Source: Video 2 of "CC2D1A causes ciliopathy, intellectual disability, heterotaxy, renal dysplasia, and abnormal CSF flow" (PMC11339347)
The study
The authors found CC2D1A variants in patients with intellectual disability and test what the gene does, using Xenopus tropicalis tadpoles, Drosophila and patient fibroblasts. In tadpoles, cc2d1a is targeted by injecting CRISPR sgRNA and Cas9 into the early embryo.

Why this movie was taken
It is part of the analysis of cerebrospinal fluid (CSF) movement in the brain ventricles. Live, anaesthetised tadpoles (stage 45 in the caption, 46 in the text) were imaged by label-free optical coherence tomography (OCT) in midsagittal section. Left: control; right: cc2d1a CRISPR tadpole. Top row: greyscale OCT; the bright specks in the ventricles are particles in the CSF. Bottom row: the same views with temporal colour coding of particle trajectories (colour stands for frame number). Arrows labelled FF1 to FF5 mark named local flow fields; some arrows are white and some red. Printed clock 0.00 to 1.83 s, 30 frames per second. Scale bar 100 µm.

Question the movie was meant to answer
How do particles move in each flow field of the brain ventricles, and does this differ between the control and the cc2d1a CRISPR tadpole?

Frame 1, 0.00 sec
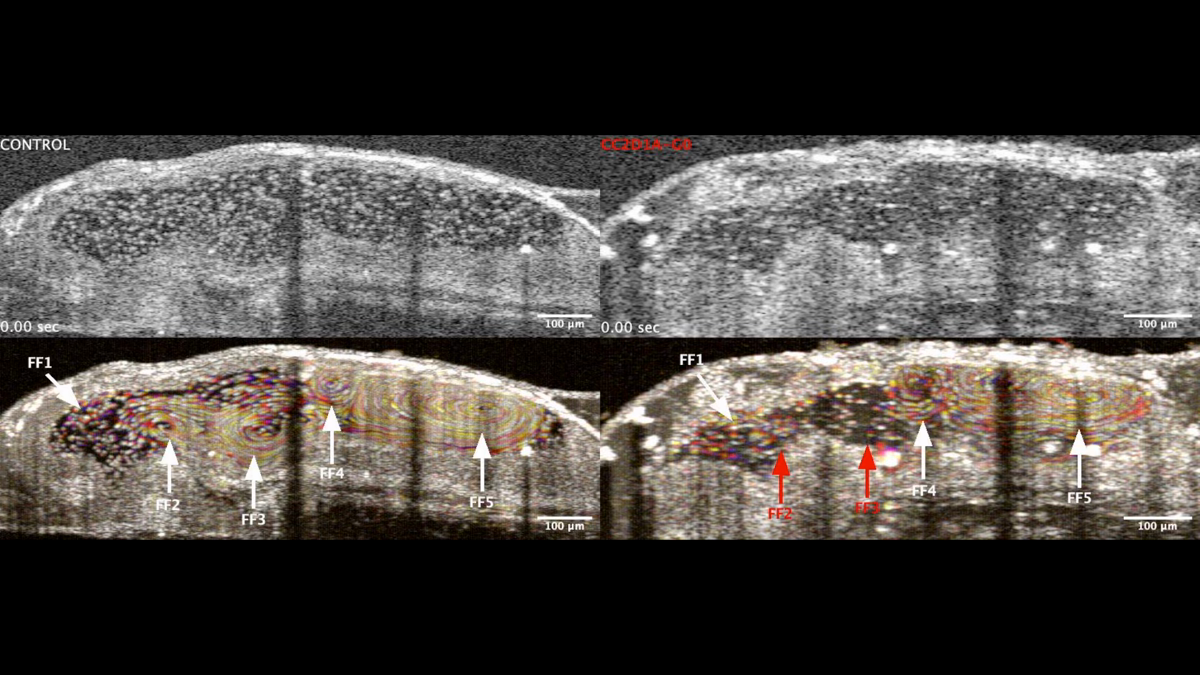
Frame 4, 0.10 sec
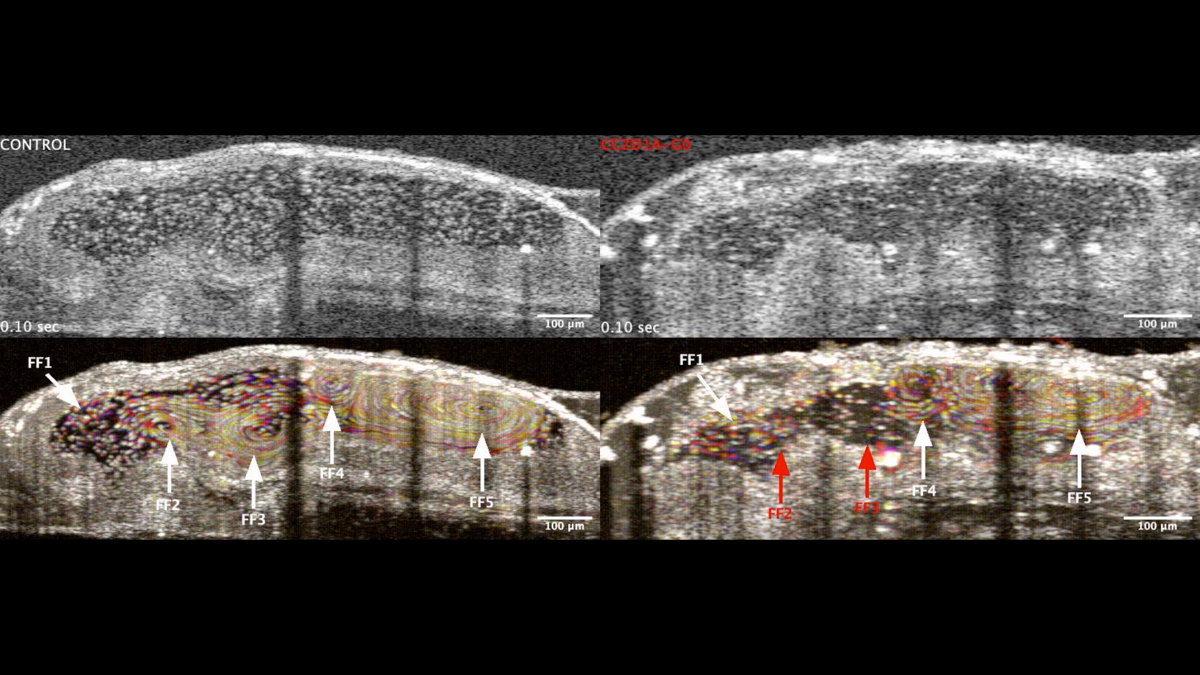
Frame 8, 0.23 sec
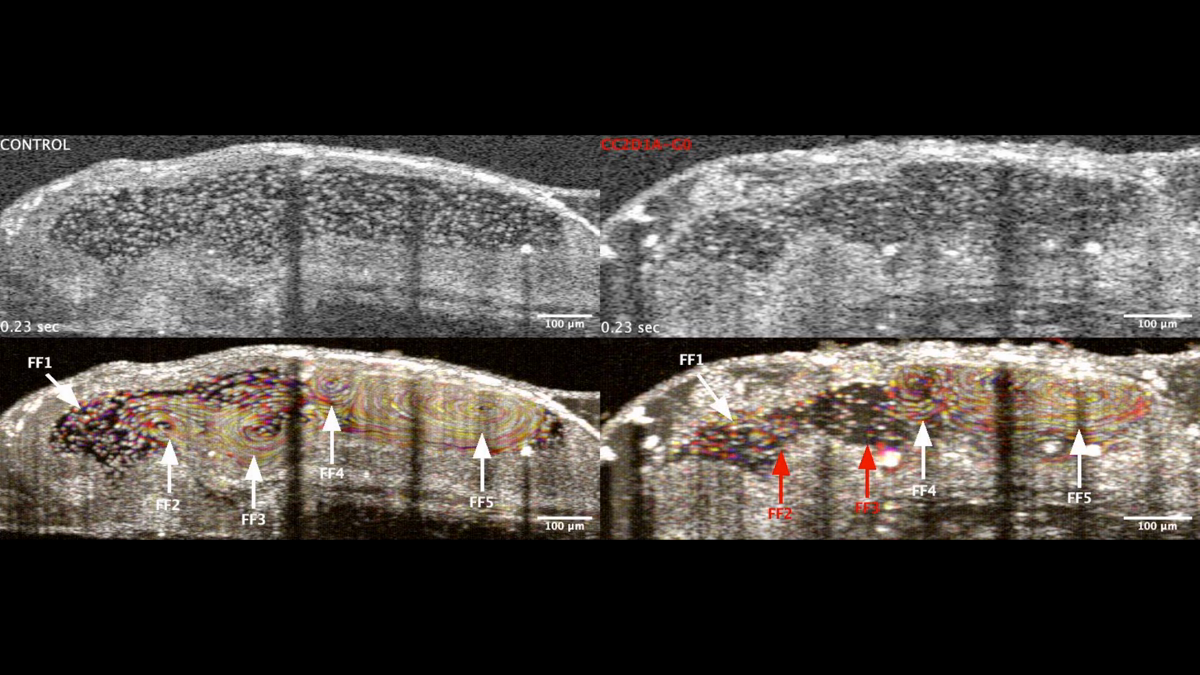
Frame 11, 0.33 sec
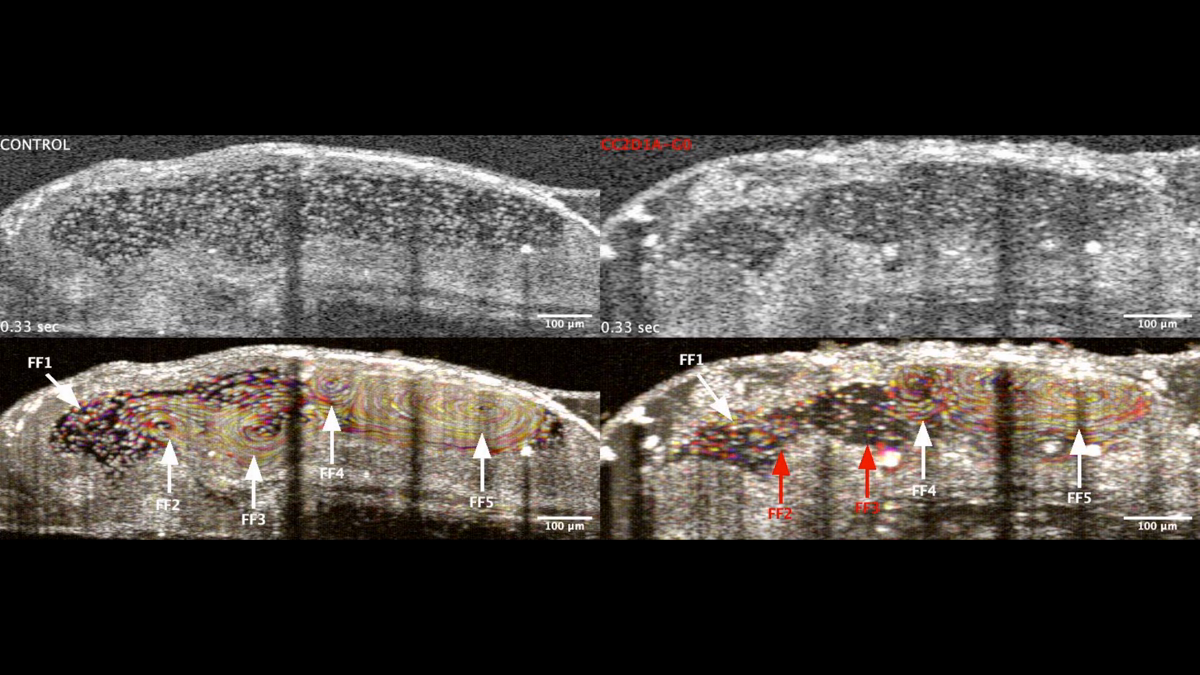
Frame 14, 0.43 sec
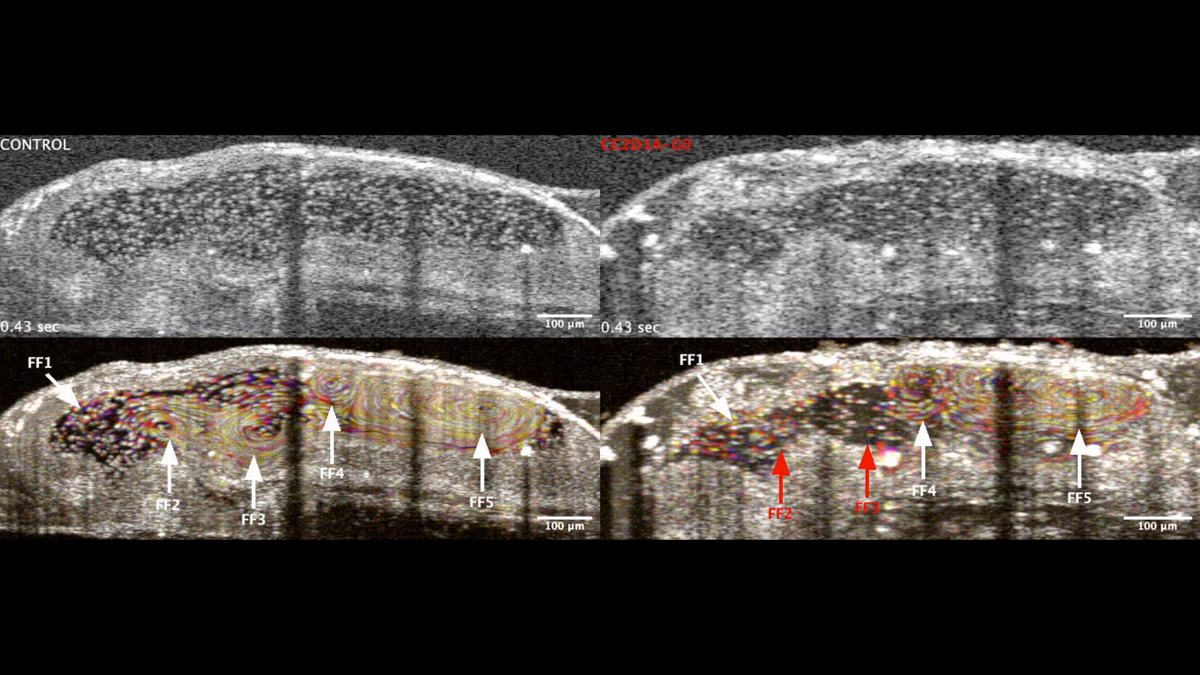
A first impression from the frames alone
CSF beneath the FF2 roof runs the opposite way to control, so FF2 may be reversed or overrun and not only lost. Seen in frames and notes: control CSF runs headward under the FF2 roof at about 50 µm/s. In the CRISPR forward cavity it runs tailward under the roof at about 30 µm/s, sinks near FF2 and returns headward below at about 15 µm/s. This is the FF1 sense of rotation, but faster than control FF1 (about 10 µm/s). Established: opposite-turning neighbours move together at their contact, so removing FF2 need not speed up FF1. Inference: FF1 cilia may expand into the space, FF2 cilia may be misoriented, or the marked cavity may be only telencephalon, with the diencephalic space squeezed into the neck. 'FF2 absent' would hide these different mechanisms.

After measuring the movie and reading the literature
Leftover front swirl, not a reversed second swirl
In the one gene-edited tadpole filmed, fluid in the front brain cavity turns the opposite way to the missing second swirl, but this is the normal direction of the first swirl, which the paper marks as still present, so it is poor evidence that the second swirl reversed.

What could not be tested comes first: there is one CRISPR tadpole and one control, one plane each, no regional marker and no cilia orientation. The paper's only other movie is not of the brain.

The tadpole forebrain normally holds two fluid swirls. With the head to the left, FF1 turns clockwise (tailward under the roof) and FF2, behind it, counter-clockwise; they sink together where they meet. The first reader saw tailward flow near the CRISPR FF2 mark and asked whether FF2 was reversed or overrun.

The flow is real. Tissue does not drift. The CRISPR forward cavity turns clockwise at +0.57 per second (0.44 to 0.68), while control FF2 turns at -2.1 and control FF1 at about +0.23; the same fit finds CRISPR FF4 with its expected sign. Mid-roof flow is tailward at 29 µm/s in every third of the movie. The return along the floor is weak (row medians 1 to 7 µm/s) and single boxes there changed sign, so the stated 15 µm/s is not supported.

The comparison is less striking than it sounds. The tailward streak lies at the authors' own FF1 arrow and ahead of the FF2 arrow. Fluid at the FF2 arrow resembles the normal FF1/FF2 contact, and the cavity behind is nearly still. The simplest reading is a surviving FF1 with FF2 lost, as the paper marks: clockwise FF1 kept, FF2 and FF3 crossed out. Nothing points to reversed FF2.

One difference remains. In this pair the CRISPR roll turns about 2.4 times faster than control FF1, so the reader's 'faster' holds here. By proportion it reaches FF2's share of the cavity, but in micrometres it is no wider than control FF1. A smaller or slightly off-midline forebrain could look the same. A power test recovered motion injected into the neck, so FF2 at control speed is unlikely there; a weak, unstable headward signal means a slow remnant is not excluded.

Against any general effect: Fig 4C shows FF1 speed unchanged, and the CRISPR FF2 site in Fig 4B looks nearly still. Close-ups of Fig 4H-I show disrupted, sparse cilia, without orientation.

A useful caution survives: Fig 4C shows FF2 only slightly slower though the text says near-absent, and its speeds are unsigned, so motion supplied by FF1 would not be told apart.

Verdict: direction confirmed in one of one tadpole; FF2 placement partly; reversal unsupported; expansion untested. The deciding test is signed velocimetry over serial planes in many tadpoles.

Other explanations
1. FF1 truly expanded and sped up into FF2 territory (a subset of the best explanation; about 20%). FOR: faster rotation; by front-to-neck fraction the roll reaches about 0.9 of the forward cavity against about 0.57 for control FF1 (rough landmarks). AGAINST: no wider in absolute size (about 120 against 157 µm); sinking limb near the deepest floor point, roughly as the control contact is (control point by eye); Fig 4C FF1 ns; Fig 4B FF2 site looks still.

2. Cavity mainly telencephalic or section off-midline, with FF2 territory squeezed into the neck (25-30% as a contributor; can coexist with the above). FOR: ventricle about 694 against 953 µm by printed bars, thick roof, narrow neck. AGAINST: FF4 and FF5 visible in the same plane; paper reports no gross morphological change.

3. FF2 reversed by misoriented cilia (about 4%). FOR: motion of opposite sign ahead of the FF2 arrow. AGAINST: one roll with FF1's sense, no second clockwise roll behind it; Fig 4H-I show disrupted, sparse cilia, with no orientation measured.

4. A FF2 remnant in the neck, normal sense. Power test: headward motion injected into the neck at 5-40 µm/s was recovered with the right sign and within 50% in 8-10 of 10 trials (fast speeds underestimated). Control-like FF2 speed is therefore unlikely there; real particles may be fainter than injected ones, and a flow of a few µm/s remains possible.

5. Drift or noise (under 3%): excluded by stable tissue, bootstrap and positive controls.

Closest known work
Nearest: PMC6470164 (opened by passages). Same: OCT method, FF1 clockwise, FF2 counter-clockwise, both uniting to send CSF ventrally; regional loss (crb2 loses FF1-3, keeps FF4-5). Differs: FF1 is lost together with FF2 there. Left as new: only that, in one cc2d1a tadpole, the kept FF1-type roll reaches the FF2 arrow and turns faster than the control's FF1.
PMC7731788 (opened by passages): same five fields and polarity, independent of heartbeat; no such case in passages read.
PMC3848805 (opened by passages): foxj1 knock-down loses cilia and flow and reduces the diencephalon, relevant to the squeezed-cavity rival; no swirl sign.
PMC10013924 (opened by passages): zebrafish ccdc57 loss gives ependymal polarity defects and disordered flow; a polarity route is plausible in general, but no reversed neighbouring swirl in passages read.

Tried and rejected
Coarse velocimetry missed most of the CRISPR forward cavity; smaller windows with a shuffled-time null recovered it. Automatic roof/floor tracing was unstable in the control, so landmark fractions are approximate. A first version of the rotation and power test returned no output; the lighter rerun worked. A counter-clockwise remnant in the CRISPR neck was not found but a slow one is not excluded. Absolute speeds are uncertain: control FF2 roof is about 58 µm/s here against a plotted median near 8 in Fig 4C; averaging or playback rate may explain it, so signs and within-movie ratios carry the argument. Ratios between panels also assume the two printed scale bars and equal playback rate. Searches gave no closer case.

